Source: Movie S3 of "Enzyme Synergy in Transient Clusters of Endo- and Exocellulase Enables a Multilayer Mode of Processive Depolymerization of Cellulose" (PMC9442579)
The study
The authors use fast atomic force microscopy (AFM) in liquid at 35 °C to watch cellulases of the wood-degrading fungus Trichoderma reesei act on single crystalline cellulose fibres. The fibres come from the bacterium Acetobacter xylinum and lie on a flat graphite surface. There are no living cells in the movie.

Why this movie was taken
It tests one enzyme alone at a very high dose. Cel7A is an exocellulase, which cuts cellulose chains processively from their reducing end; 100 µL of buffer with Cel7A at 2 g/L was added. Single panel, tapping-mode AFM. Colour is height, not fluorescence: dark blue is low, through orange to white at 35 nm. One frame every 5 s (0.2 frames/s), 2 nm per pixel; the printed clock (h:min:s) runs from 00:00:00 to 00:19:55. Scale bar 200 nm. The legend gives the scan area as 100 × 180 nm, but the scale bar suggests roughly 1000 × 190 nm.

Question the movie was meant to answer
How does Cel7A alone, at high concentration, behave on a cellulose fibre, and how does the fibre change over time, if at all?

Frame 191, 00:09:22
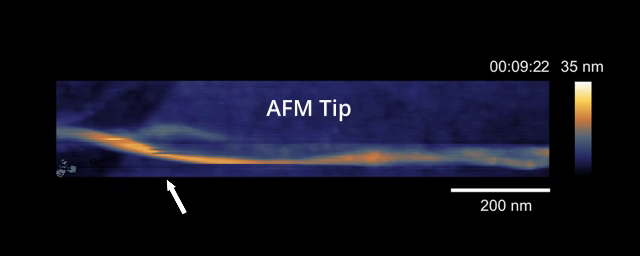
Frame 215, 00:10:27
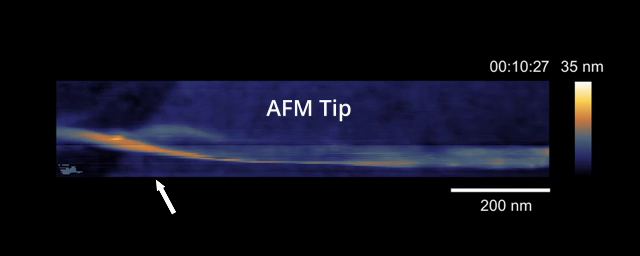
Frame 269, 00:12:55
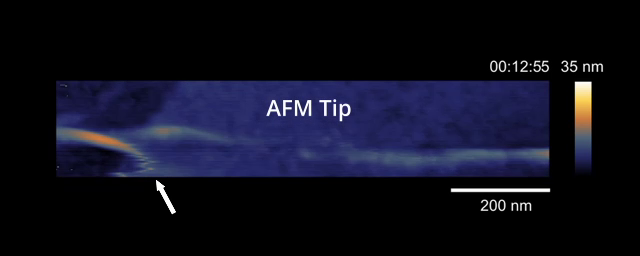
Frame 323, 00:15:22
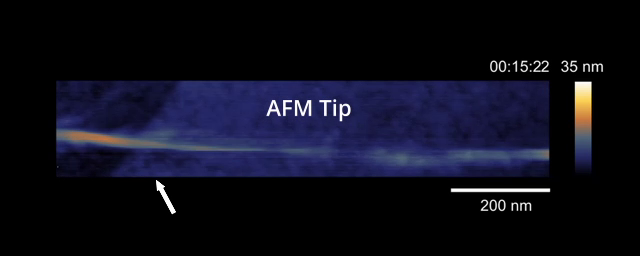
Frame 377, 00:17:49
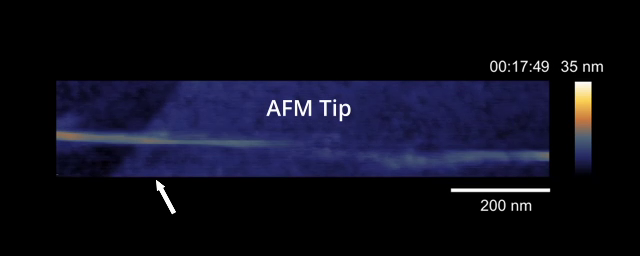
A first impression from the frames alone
A raised patch advances steadily at about 1 nm/s for over 90 s and leaves a lower strand behind. Frames: the patch on the crest of the settled strand moves inward through 12:44, 12:55, 13:16, 13:49 and 14:22, roughly 85-90 nm by eye, at a nearly even pace, and the strand behind it is lower. The graphite edge and far bundle stay in place. Inference: this is the best candidate for actual Cel7A digestion by a small crowd after the split, because it is slow, one-way, in the same direction as the early traffic, and has a lasting trough. The later abrupt loss of this strand should be treated separately.

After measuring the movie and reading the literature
Enzyme clump creeps along strand; digestion track unsupported
With only one cellulose-digesting enzyme present, one raised clump, probably several enzyme molecules, gathers on a thin cellulose strand and creeps along it at about 1 nm per second with stops and a blank gap, but the slight lowering behind it does not follow it and does not show that it digests the strand.

Cel7A threads onto one end of a cellulose chain and walks along it, cutting as it goes. The reader proposed that a raised patch on the thin strand left after the bundle split is a Cel7A crowd digesting that strand. The tests that claim needs came out against it or cannot be run: the lowering does not follow the patch, and there is no inactive-enzyme control, no amplitude image and no usable second Cel7A-only movie.

The patch itself is real, as one event on one strand. Each scan is stored twice, so I used independent scans. Material collects at the strand's left base from about frame 225, then a hump mostly 3-5 nm tall leaves it. Fits place it at 103.7 px in frame 261, 138.4 in 285 and 148.9 in 301: 91 nm at about 1 nm/s. Substrate, strand position and dangling loop do not follow it.

It is not steady. It waits, jumps about 19 nm between two scans, runs, stalls, vanishes for about three scans, and a hump reappears further on. Continuity across the blank is inferred.

Three of three passed positions are about 0.6 nm lower, against about 0.16 nm at two positions ahead, and a first event-aligned test also gave a drop of 0.56 nm. Yet the leftmost positions partly recover. A drop occurring everywhere at once beats a drop that follows the patch in 98% of resamples to frame 293 and 79% to frame 303; the same test correctly recognised an injected 0.5 nm travelling step. Earlier windows without the patch gave steps of -0.10, -0.36 and -0.61 nm, although other windows gave smaller ones. A larger loss follows after frame 305, when the loop lies against the strand; it cannot be credited to the patch.

My reading is a small mobile Cel7A aggregate with no resolvable digestion. Identity, molecule number and mechanism are untested, and gentle pushing by the tip is not excluded. Two earlier patches in the same movie travel the same way, but at 3.7 and 4.5 nm/s, so this one is slower. The authors call those mobile, barely active aggregates and say they occur at several instances. This later event is not in Fig. S3, which ends at 08:44, nor in Figs 2-4 or S2.

What is left as new is one further instance with its track. Its pace lies within the paper's range for endo-exo clusters (1.2+/-0.9 nm/s), so pace alone does not tell the two apart, and the main text's statement that Cel7A alone forms no clusters needs the supplement's qualification. Interest is low.

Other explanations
1. Digestion by a Cel7A crowd leaving a shallow track (about 10%). For: passed bins drop about 0.6 nm against 0.16 nm ahead, and x 124-136 stays lower until frame 305. A loss of about 15 cellobiose/s would be feasible for about a dozen enzymes (inference from assumed strand width and molecule number). Against: the drop does not follow the patch, partly recovers, and is matched by placebo windows; area and height disagree.
2. Debris or a cellulose flake moved by the AFM tip (about 12%). For: fast-scan axis lies along the fibre, the neighbouring loop is being dragged, and the authors blame the tip for fibre removal. Against: no torn lines in the patch, whose centre drifts smoothly row to row in most scans; earlier patches move before the split.
3. A kink in a slack strand or coupling to the loop (about 6%). For: the blank at 295-299 and later losses coincide with the loop swinging in. Against: ridge y shifts only about 0.6 px to frame 289, and loop x stays at 54-59 while the patch moves about 35 px.
4. Drift or display artefact (about 2%). Detected graphite edge jitters (114-128 px) but does not track the patch; height ahead is steady.

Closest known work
Nearest: PMC9442579 (source, opened). Same movie and same kind of object, a mobile, barely active Cel7A aggregate. Left as new: one further, later instance on the split-off strand, its track (91 nm, about 1 nm/s, stop-and-go with a blank) and a test showing no travelling trough.
PMC8390518 (opened in passages): single quantum-dot TrCel7A, 39 nm runs at 3.2 nm/s with long static periods; same stop-and-go, but single molecules at low dose without height.
PMC5638905 (opened in passages): CBH I at 3.1 nm/s by AFM; stationary and mobile multi-enzyme clusters, but with LPMO present.
PMC8576811 (opened in passages): unidirectional fibril ablation by T. reesei cellulase mixtures.
PMC5815216 (opened in passages): LPMO with a Cel7A, ribbon thinning.
Igarashi 2011 (traffic jams): not opened; known only as cited in the papers above.

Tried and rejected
Travelling against simultaneous trough, with bootstrap and injected controls: favours simultaneous. Placebo windows: -0.10, -0.36, -0.61 nm; an earlier placebo version gave smaller steps (-0.02 to -0.18 nm) in its cleanest windows with the longer window, so the placebo depends on window choice and its larger values overlapped other events. Recovery test: partial recovery at x 112-124, none at 124-136. First event-aligned step: -0.56 nm in height, control 0.00, placebos +0.18 to -0.36, which favours a real drop. Trough behind the two earlier patches: crest changed -0.6, +0.4, +1.3, +1.5 nm; controls -0.8, -0.9, +0.2. Drift, ridge y, loop x: do not follow the patch. Row-by-row tip-drag test: no tearing, but it cannot exclude gentle pushing. S4 kymograph unusable; S2 shows visible stepwise fibril loss, so large losses are detectable by eye. Data after frame 305 excluded from the trough test because the loop lies against the strand.

